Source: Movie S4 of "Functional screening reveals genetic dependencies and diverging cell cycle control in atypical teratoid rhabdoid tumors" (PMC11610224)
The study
The authors use genome-wide CRISPR screens and drug tests in human cell lines from atypical teratoid rhabdoid tumors (ATRT), a childhood brain tumor, to study what the cells depend on and how their cell cycle is controlled. One gene followed up is AMBRA1, a substrate receptor of a ubiquitin ligase.

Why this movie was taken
It belongs to a set of four, with two ATRT lines (BT12 and CHLA06), both with AMBRA1 knocked out by CRISPR-Cas9 (sgAMBRA1), each filmed with DMSO or with 200 nM LY3295668, an inhibitor of the mitotic kinase aurora A (AURKA). This one shows CHLA06 sgAMBRA1 cells with the inhibitor. Single panel, live phase contrast, 20x objective, no fluorescent marker. The methods give one image every 20 min for 60 h; the 181 frames fit this. No clock is printed. Scale bar 38 µm. Mitosis was timed by eye, from cell rounding or chromosome condensation to the end of cell division.

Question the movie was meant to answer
How do AMBRA1-knockout CHLA06 cells behave over time with the AURKA inhibitor, and how long does mitosis take?

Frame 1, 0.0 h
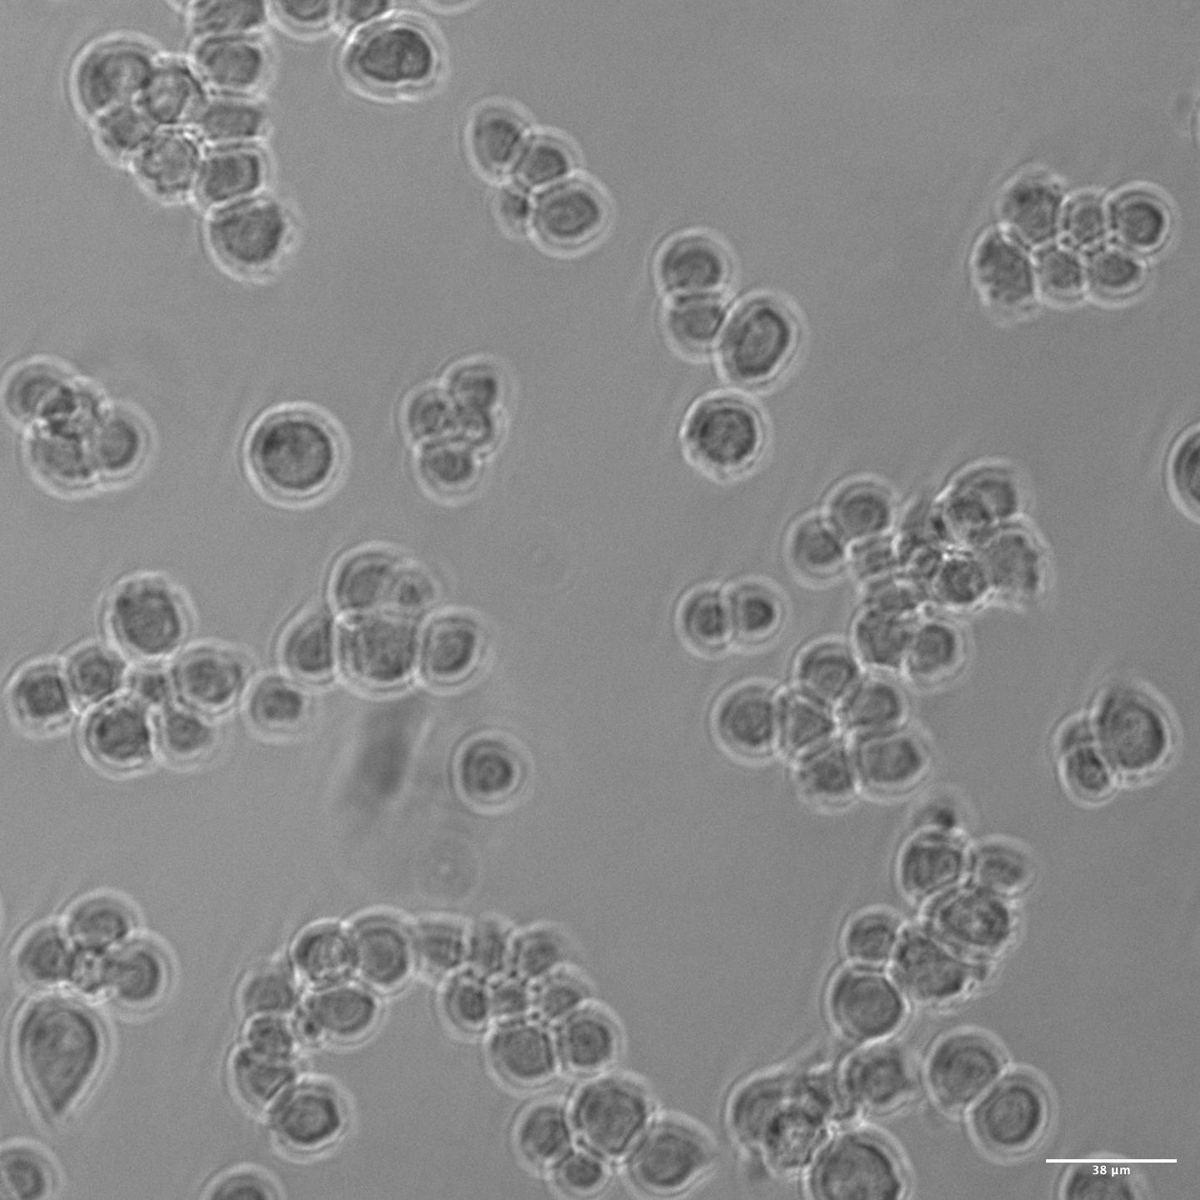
CHLA06 cells are ATRT cells, from a tumour usually defined by loss of SMARCB1, a chromatin-remodelling subunit. Here they grow as loosely attached small clusters and chains, pressed flat where they touch, with a few single cells and one tapered cell that may be gripping the substrate. AMBRA1 normally directs the CUL4–DDB1 ubiquitin ligase to D-type cyclins for destruction (PMC12101500). Work in other cells shows that its loss stabilises cyclin D, raises CDK4/6 activity, inactivates RB and pushes cells into S phase, often with replication stress. AURKA acts later, maturing centrosomes and helping build a bipolar spindle. In U2OS cells, an AURKA inhibitor prolongs prometaphase; cells then divide late, divide abnormally or, at high dose, exit undivided (PMC4171625). The movie therefore asks how a population with a loosened G1 brake copes with a weakened spindle.

At this first time point most cells keep smooth, unbroken outlines. Diameters already range from roughly 12 to 25 µm, which could reflect cell-cycle stage, ploidy or both. This frame is out of focus, so nuclei, surface detail and early death cannot be judged yet. Because interphase cells are already round, rounding alone is a weak sign of mitosis here; loss of the nuclear outline, condensed chromosomes and actual division will be more reliable.

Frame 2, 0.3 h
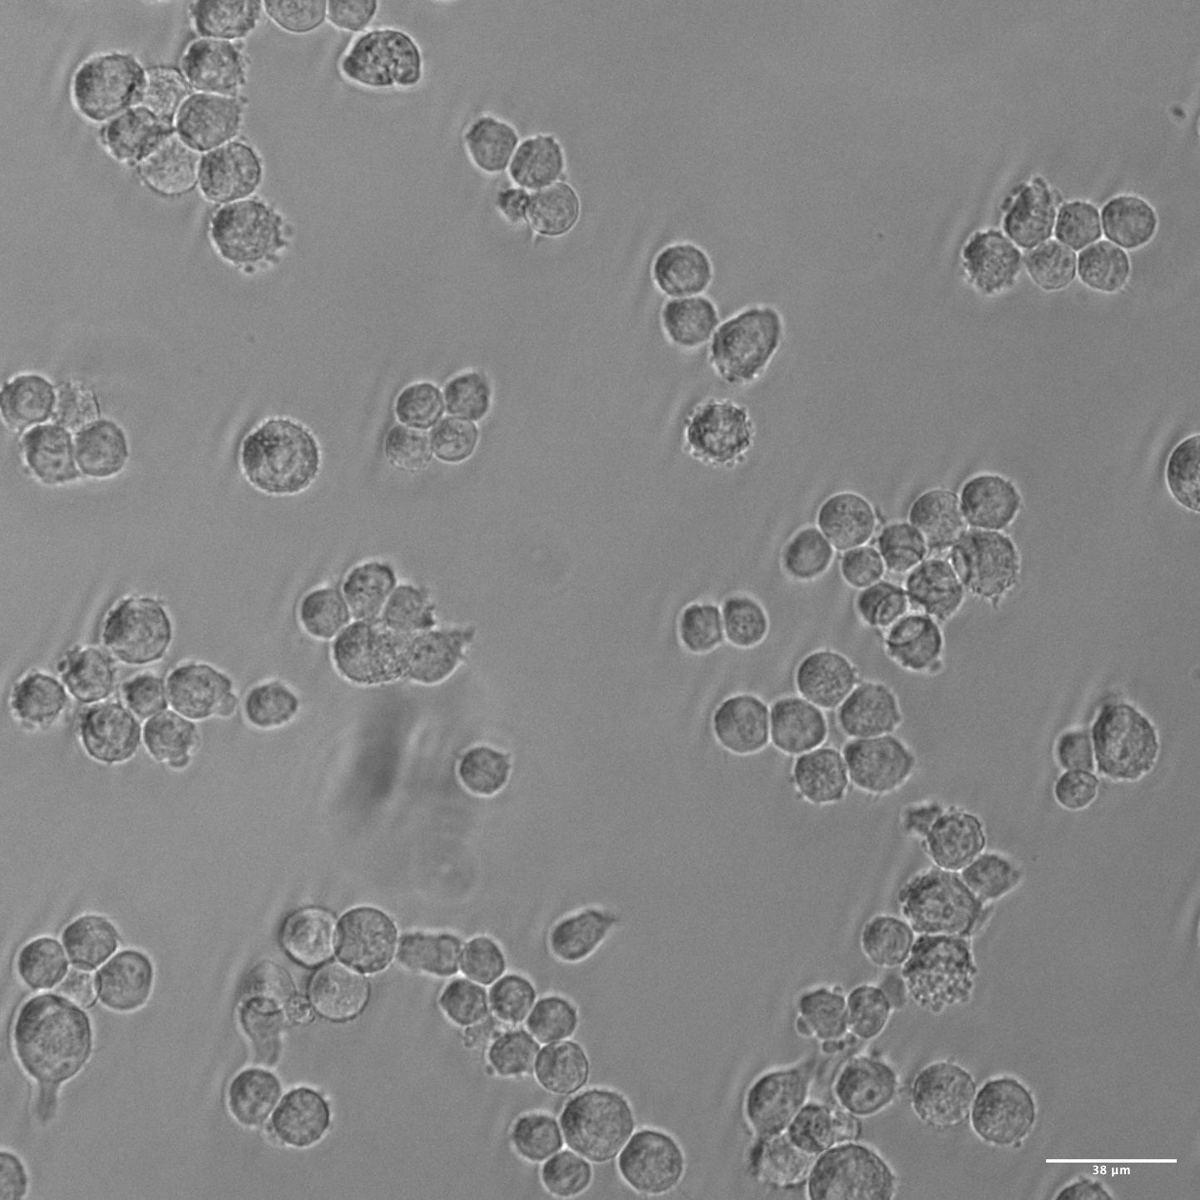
The CHLA06 cells are already rearranging their surfaces and contacts, and no division is evident. Sharper focus accounts for much of the apparent change, now revealing fine knobs and ruffles around several large cells. Knobs like these typically form when actomyosin pressure pushes membrane off the cortex, so they could reflect weak-adhesion motility, mitotic rounding or early stress; texture alone cannot say which. The tapered cell has rounded its body above a narrow stalk, suggesting a retained adhesion or trailing tail. A tailed cell now lies free beside the chain, having moved at least 10 µm if it came from there, so contacts between cells seem to be loose.

Most clustered cells prove intact and overlapping, and many show a round nuclear outline. One isolated cell near the upper-left chain is different: its interior is coarsely speckled and dense, so it is probably already dying at the start of filming. The broad size range persists in focus. None of this can yet be attributed to AURKA inhibition.

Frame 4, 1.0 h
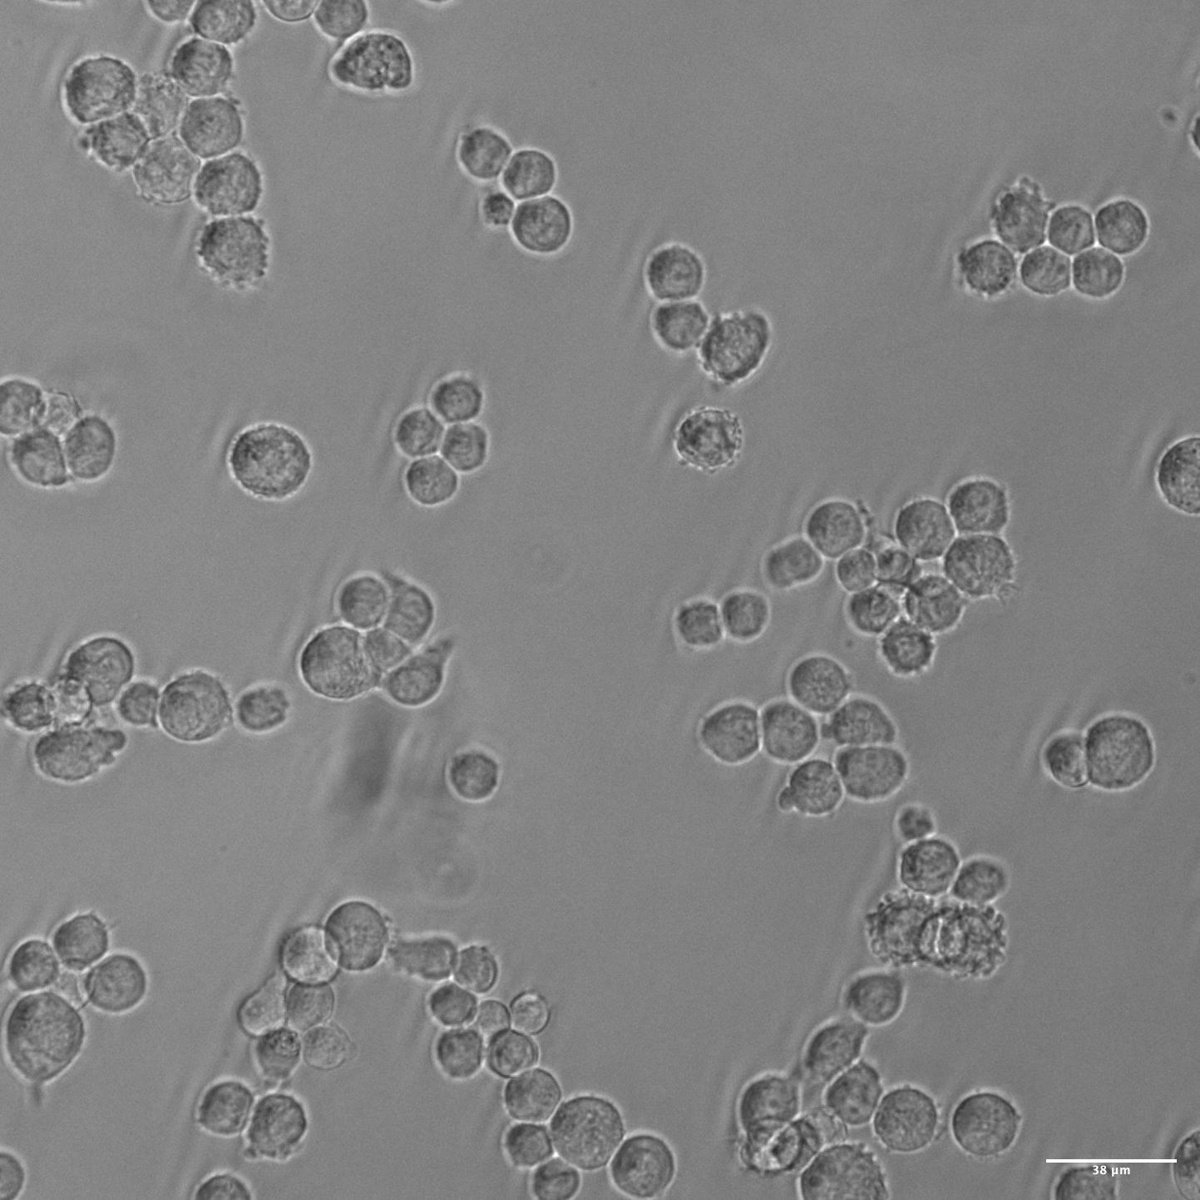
The CHLA06 cells move actively while keeping loose contacts, and at least one has very probably divided despite the AURKA inhibitor. In the lower-left clump, a pale, rounded cell about 17 µm wide became elongated with a bulging outline at 0.7 h, then was replaced by two adjoining cells of about 14 µm at 1.0 h. Their combined volume matches the original, as expected of cytokinesis. Overlap prevents certainty, and no chromosomes or furrow are resolved. Because the cell was already rounded, it may have passed the AURKA-dependent steps before filming began, so this says little about mitotic duration.

Another cell is probably just entering mitosis: the large cell of the right-hand trio still shows a nuclear outline and a rough surface at 0.7 h, and by 1.0 h it is round, smoother and uniform inside, as when the nuclear envelope breaks down and the cortex tightens.

Elsewhere, cells exchange round and polarised shapes within 20–40 min, which fits contractile, bleb-driven motility. The free tailed cell appears to rejoin the chain, and the large cell's stalk shortens. Two large, knobbly cells swivel and overlap without losing their knobs or dividing, so a sustained rough surface alone does not identify mitosis.

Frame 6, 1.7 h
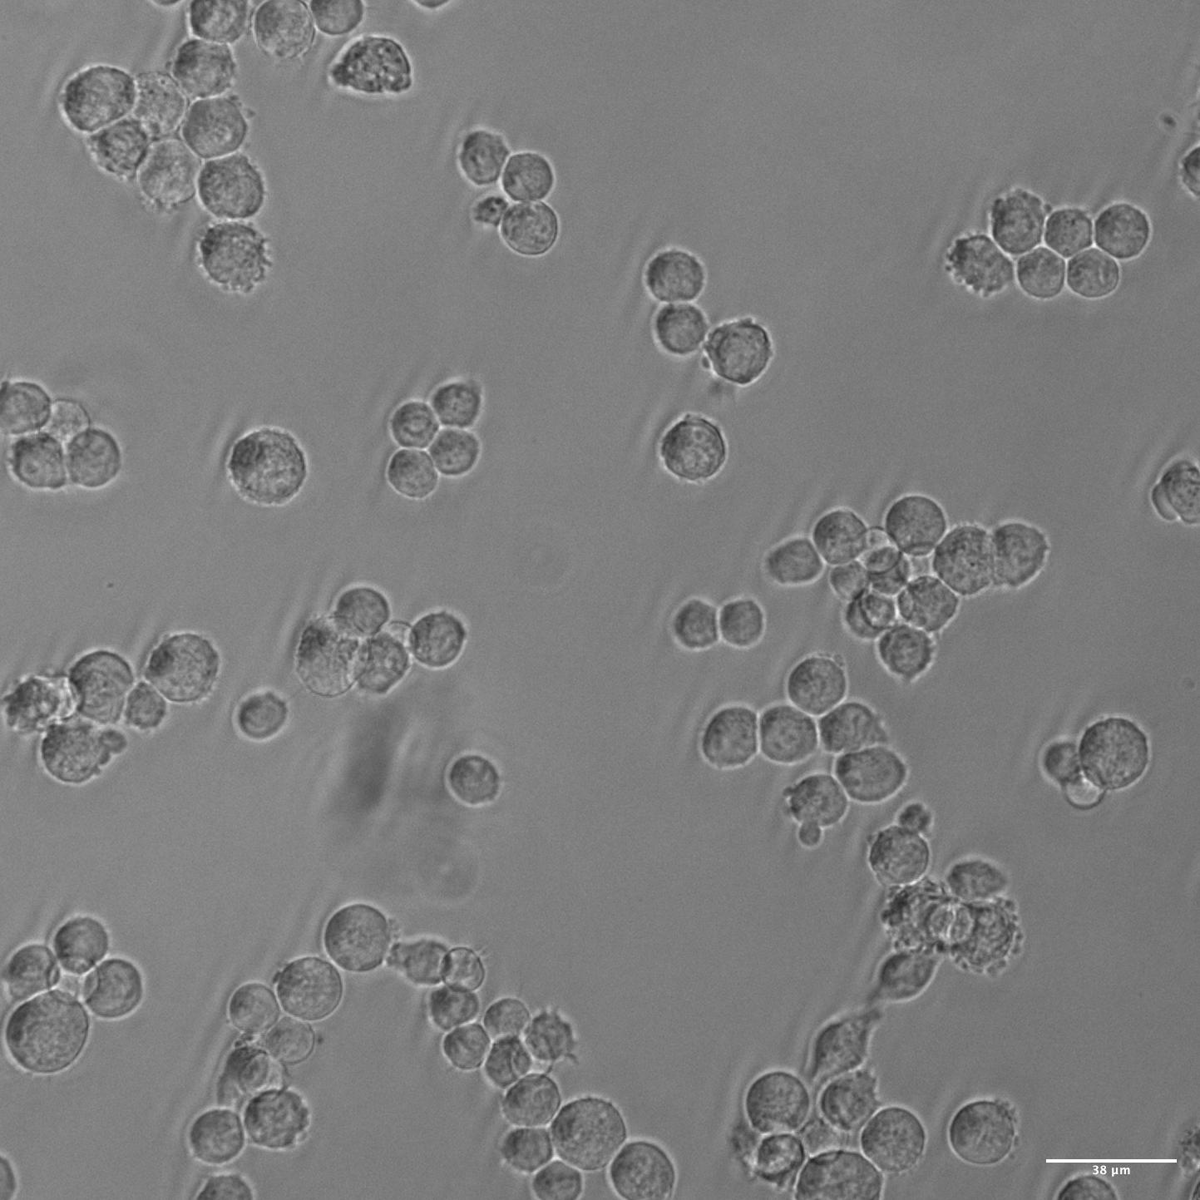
The CHLA06 cells keep remodelling their cortex and contacts, with no convincing division in these 40 min. Surface roughness now looks reversible: a free, knobbly cell becomes almost smooth and its polarised neighbour rounds up, while a cell at the end of another cluster becomes knobblier. None of these divides, so the roughness more likely tracks cortical contraction than mitotic stage.

Tails are equally short-lived. The large cell loses its stalk, and a tapered cell pulls in its tail and rounds, as expected when a weak adhesion releases. Below the knobbly pair, two cells instead stretch and taper toward each other, probably under tension at a shared contact, though a late bridge between sisters cannot be excluded. Another large cell pivots around a small neighbour, leaving its former chain-mate alone.

A pale body emerging beside a large cell could be a hidden cell, a bleb or a division product. An effect of AURKA inhibition is still not distinguishable.

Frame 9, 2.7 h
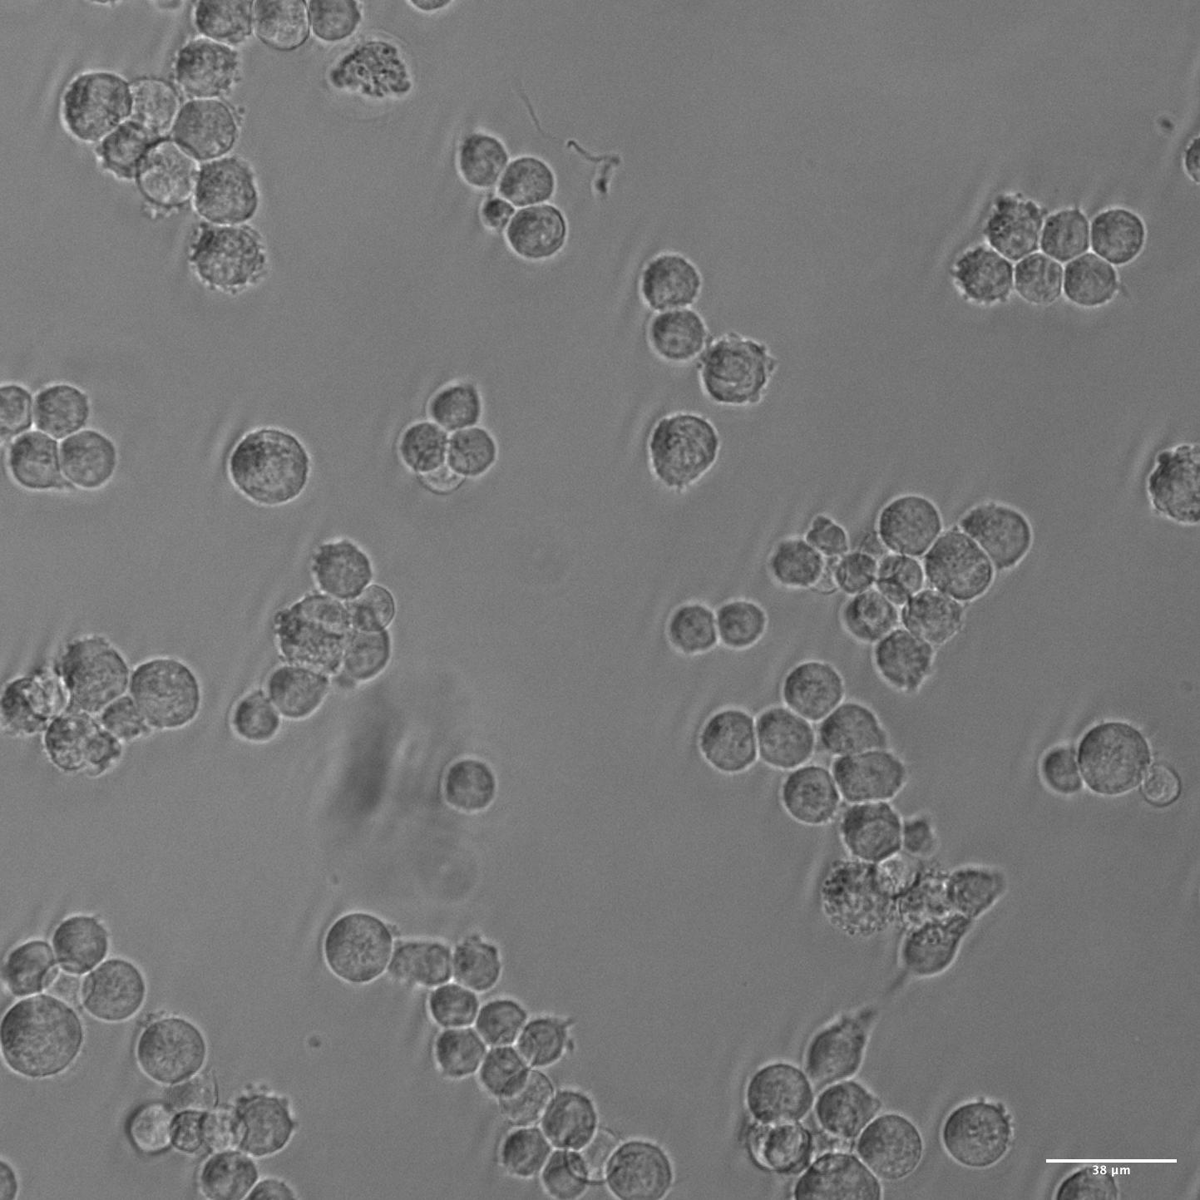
Division and death are now occurring side by side. In the lower-central chain, a smooth cell about 21 µm wide, round since at least 0.3 h, gives way between 1.7 and 2.0 h to a cell of about 16 µm beside a paler partner of about 15 µm. Both remain at 2.7 h and their volume roughly matches the original, so cytokinesis is very likely. In the large right-hand cluster, a smooth 17 µm cell breaks into lobes in the same 20 min and leaves small, unequal bodies of about 10 µm or less, which fits an asymmetric or multipolar division, or failed cytokinesis with shedding. When either mitosis began is unknown.

The isolated granular cell near the upper-left chain loses membrane integrity by 2.3 h: a thin, swollen membrane now surrounds its still-dark, clumped contents. This fits lytic death, perhaps secondary to apoptosis. The cell was already granular at 0.3 h, so its death cannot be assigned to AURKA inhibition during filming.

Weak adhesion still dominates behaviour. A large cell leaves its chain-mate and is displaced roughly 45 µm along with nearby cells, while a lone cell joins the central-left cluster. The tapered pair's link has thinned almost to a thread, which still fits either a stretched adhesion or a late sister bridge.

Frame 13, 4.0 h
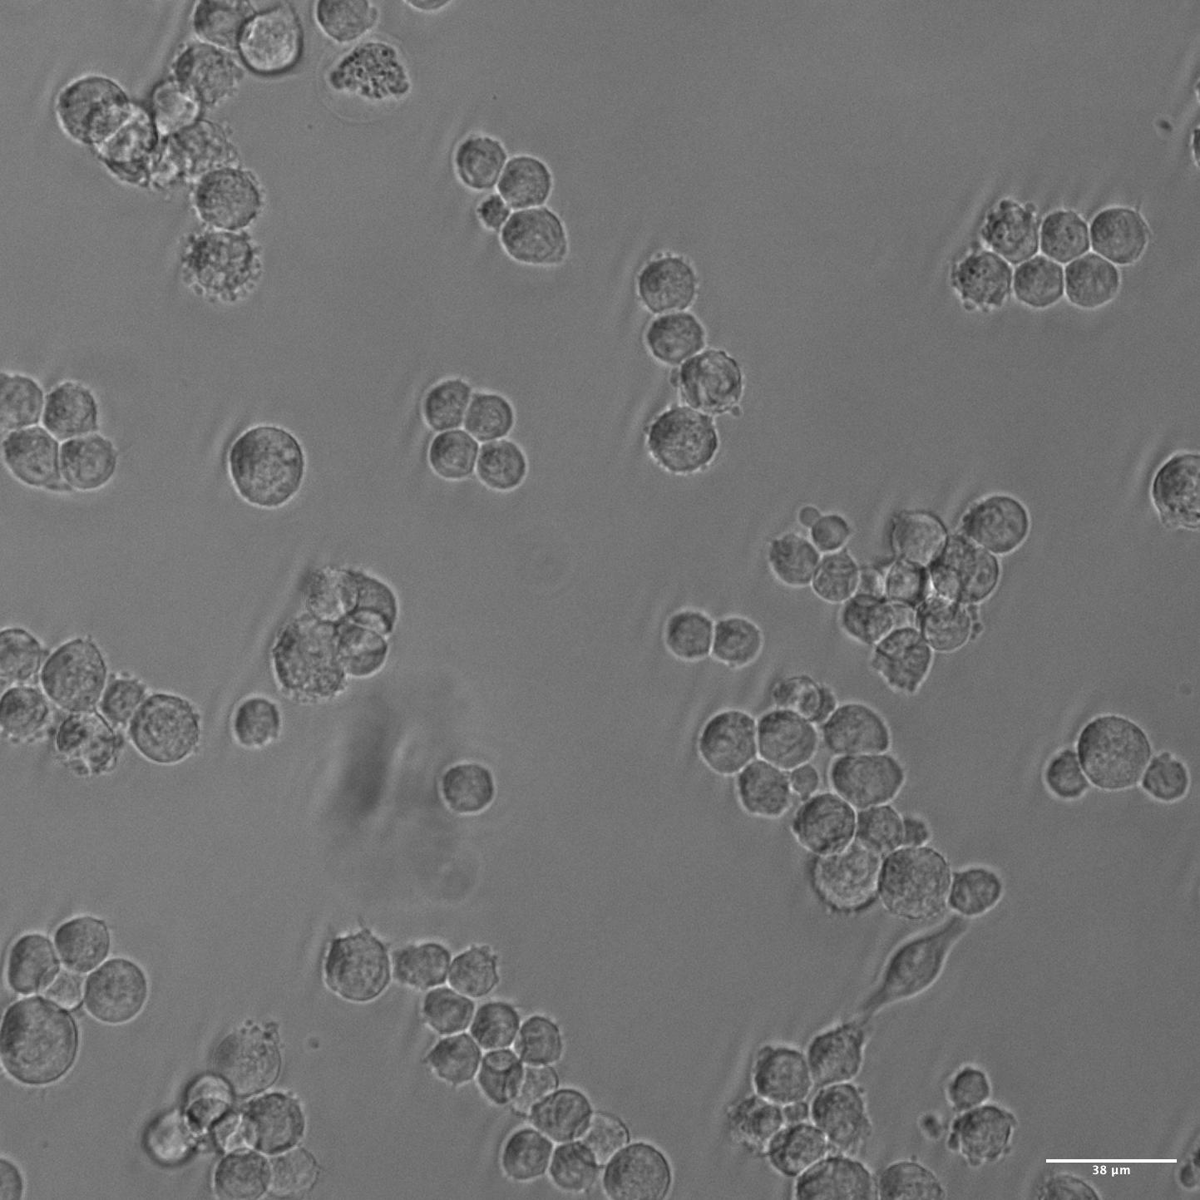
A wave of violent cortical episodes sweeps through the CHLA06 cells between 3.0 and 4.0 h, and none gives two clear daughters. At least six cells, most of them round and smooth beforehand, suddenly throw out large lobes. The clearest, about 19 µm wide at the upper end of the lower-central chain, had been round and smooth, with no distinct nuclear outline, since at least 0.3 h; it lobes at 3.0 h and is a single, spiky cell of almost the same size by 3.3 h. Two cells in the central-right group lobe at 3.0–3.3 h: one sheds beads and shrinks, the other is left as a 14 µm cell beside a body of about 9 µm. Others lobe in the large cluster, the lower cluster and the lower-left clump.

In other cells, cortical tension at anaphase drives such blebbing, and AURKA-inhibited U2OS cells often bleb as they leave a long prometaphase undivided (PMC4171625). Failed mitotic exit is therefore the leading reading, although early apoptosis could explain the cell that sheds and shrinks.

The isolated lower-right cell lobes at 3.7 h and ends as a knobbly cell beside a body about 12 µm wide; unequal division or shedding would both fit. The tapered cell now stretches toward neighbours at both ends, favouring adhesion under tension over a sister bridge.

